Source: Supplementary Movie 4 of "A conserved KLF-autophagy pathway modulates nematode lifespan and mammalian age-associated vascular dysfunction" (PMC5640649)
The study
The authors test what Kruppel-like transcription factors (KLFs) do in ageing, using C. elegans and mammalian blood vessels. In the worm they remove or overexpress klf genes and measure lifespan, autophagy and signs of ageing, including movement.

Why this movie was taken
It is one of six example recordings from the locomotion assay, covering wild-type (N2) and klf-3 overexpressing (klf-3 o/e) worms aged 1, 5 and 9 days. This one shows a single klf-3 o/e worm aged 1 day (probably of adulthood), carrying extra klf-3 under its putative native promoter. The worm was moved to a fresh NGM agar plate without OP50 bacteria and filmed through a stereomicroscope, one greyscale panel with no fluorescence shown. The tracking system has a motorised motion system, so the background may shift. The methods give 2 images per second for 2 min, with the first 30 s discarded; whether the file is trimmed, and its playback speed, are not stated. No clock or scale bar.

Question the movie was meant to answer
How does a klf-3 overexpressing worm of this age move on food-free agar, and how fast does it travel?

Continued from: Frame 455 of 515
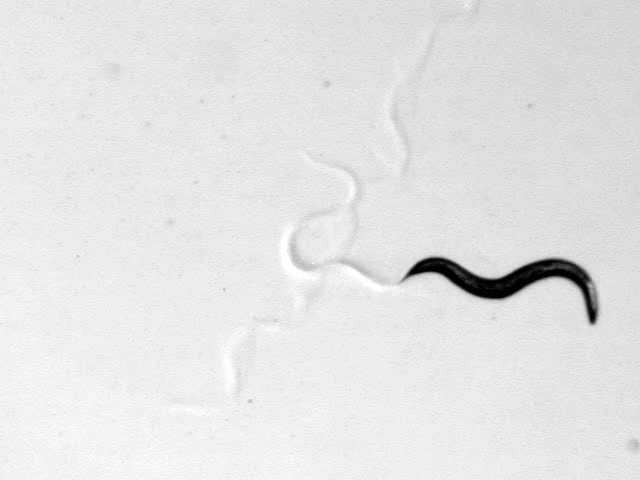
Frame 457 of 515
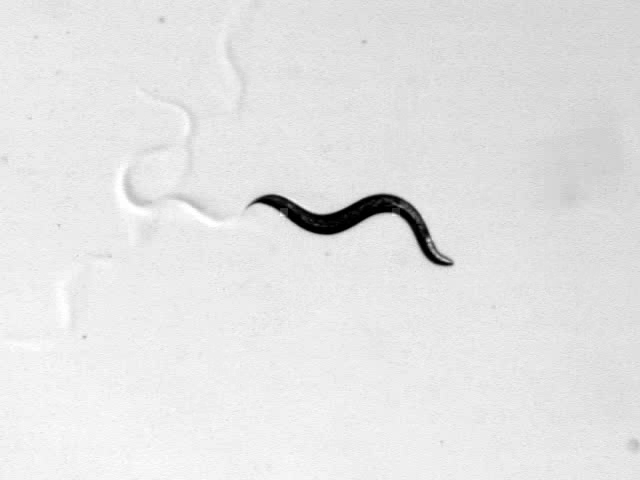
The worm ends its long, deep head bend and starts the opposite one without interrupting its forward run. The head, which pointed almost straight across the line of travel at frame 455, hooks at its tip one frame later and by frame 457 its tip points nearly along the course. The swing I left open therefore lasted at least 14 frames, making the slow cycle close to 28–30 frames. Probably the head muscles that held the bend are relaxing as their opposites contract, as in the earlier switches, though the bend could still steer the path as it passes back.

Relative to marks on the agar, the tail and body advance roughly 6% of body length, faster than the recent average, while the rear and midbody bends stay nearly fixed. Slip is small here, but two frames cannot show that traction or pace has lastingly improved. The large joint shift of worm and groove is stage recentring.

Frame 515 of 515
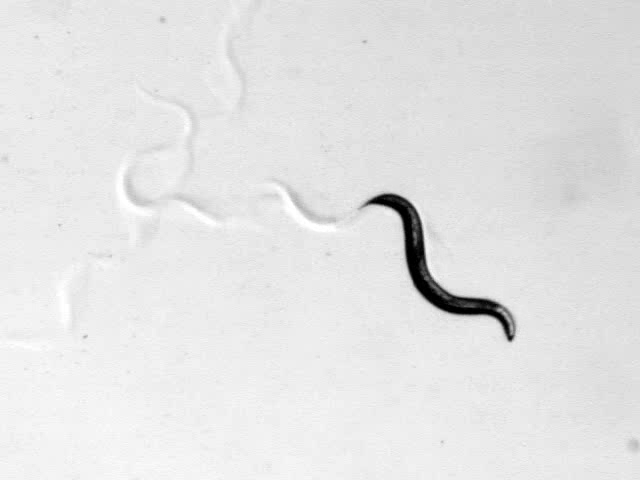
The worm falters, makes a second, much shorter reversal, then turns and runs forward again. It first stalls and slips back about 3% of its length by frame 461, straight after the stage move. It then gains about 0.13 body lengths as the next head hook forms by frame 467. That hook is withdrawn from about frame 469: the body backs up roughly 0.2 body lengths by frame 481, the head retreats about 0.3, and the tail bends off its path. Forward movement restarts at once, slowly at first, the head curls deeply the other way by frame 496, and the crawl picks up.

The tail gains about 0.5 body lengths between frames 481 and 515, so a near-normal pace returns quickly. The body follows the new bend and leaves the abandoned head imprint beside it. Its axis swings about 35°, partly undoing the earlier reorientation.

Probably AVA and A-type drive briefly overrode AVB and B-type drive, followed by one-sided neck contraction. In other work, reversals shorter than half a body length are less likely to lead into an omega turn than long ones (PMC8570696), which fits the modest turn here. The movie ends with coordinated locomotion intact; crediting that to klf-3 requires wild-type and older worms, and absolute speed needs calibration.

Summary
The klf-3 overexpressing worm crawls by passing alternating muscle bends from head to tail. The bends stay nearly fixed on the agar, so the body slides through them with little slip (roughly 10–15% of the wave). Head bends start each wave and, when deeper or longer on one side, steer the path. Times are given in frames because the playback speed is unknown.

The worm runs forward from frame 1 to 323, usually gaining 0.35–0.42 body lengths per 16–30-frame cycle. It is fastest around frames 95–160. It steers gradually away and back twice (about frames 57–149 and 185–321) and slows briefly (near frames 57–64 and 273–281). It reverses abruptly at about frame 324, with the wave now passing toward the head, and backs up nearly 0.8 body lengths, faster than it had been crawling. The reversal ends at about frame 361; forward crawling restarts at once and, after a deep bend that never closes into an omega turn, heads about 130° off the old course. After a stall at frames 457–461, a second reversal (about 469–481) covers only 0.2 body lengths and leads to a turn of about 35°. Probably AVA/A-type drive briefly replaced AVB/B-type drive both times.

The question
The movie answers this partly. How the worm moves is clear: it makes a long, coordinated forward run (frames 1–323), broken late by two reversals with turns (324–427 and 469–515), a pattern resembling food search in other work. Speed is only relative, measured against agar marks because the stage recentres. During the run the worm averages about 0.02 body lengths per frame along its track (0.017 in net displacement), from about 0.01 in the slow spells to 0.027 at best. Without a scale bar or a certain frame interval, micrometres per second cannot be given. The stated 2 images per second probably does not describe this file, since 515 frames would outlast the recording and a cycle would last about 10 s, against about 2 s for typical forward crawling (PMC7986531). The day-1 wild-type example, measured the same way, averages about 0.027 body lengths per frame and shows no sustained reversal. If the two files share a frame interval, this young klf-3 worm is not faster; one worm of each kind cannot show a klf-3 effect.

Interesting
First, several late changes came directly after stage moves: the slowing (273), the first reversal (323), its end (360) and the stall (457). Worms back away from plate vibration (PMC3750945), so some of these events may be evoked rather than spontaneous. Confidence is low: eight earlier moves, and those in the wild-type example, produced no reversal, and the second reversal began 12 frames after a move. Filming with the stage held still, or in touch-insensitive mutants, would test it.

Second, the longer reversal preceded the larger turn (about 130° against 35°). In other work, long reversals are more likely to be followed by omega turns (PMC8570696). Confidence is high in the two events but low in a rule for this strain. Optogenetic AVA activation of varied duration, in wild-type and klf-3 o/e worms, would test it.

Third, stride usually stayed near 0.35–0.42 body lengths while cycle length varied from about 17 to 30 frames, though it fell to about 0.3 near frames 162–183. Rhythm and bend amplitude may be partly separately controlled, so ageing or klf-3 could affect one alone. Confidence is moderate for this worm. Calibrated tracking of frequency, amplitude and slip across ages and genotypes would test it.

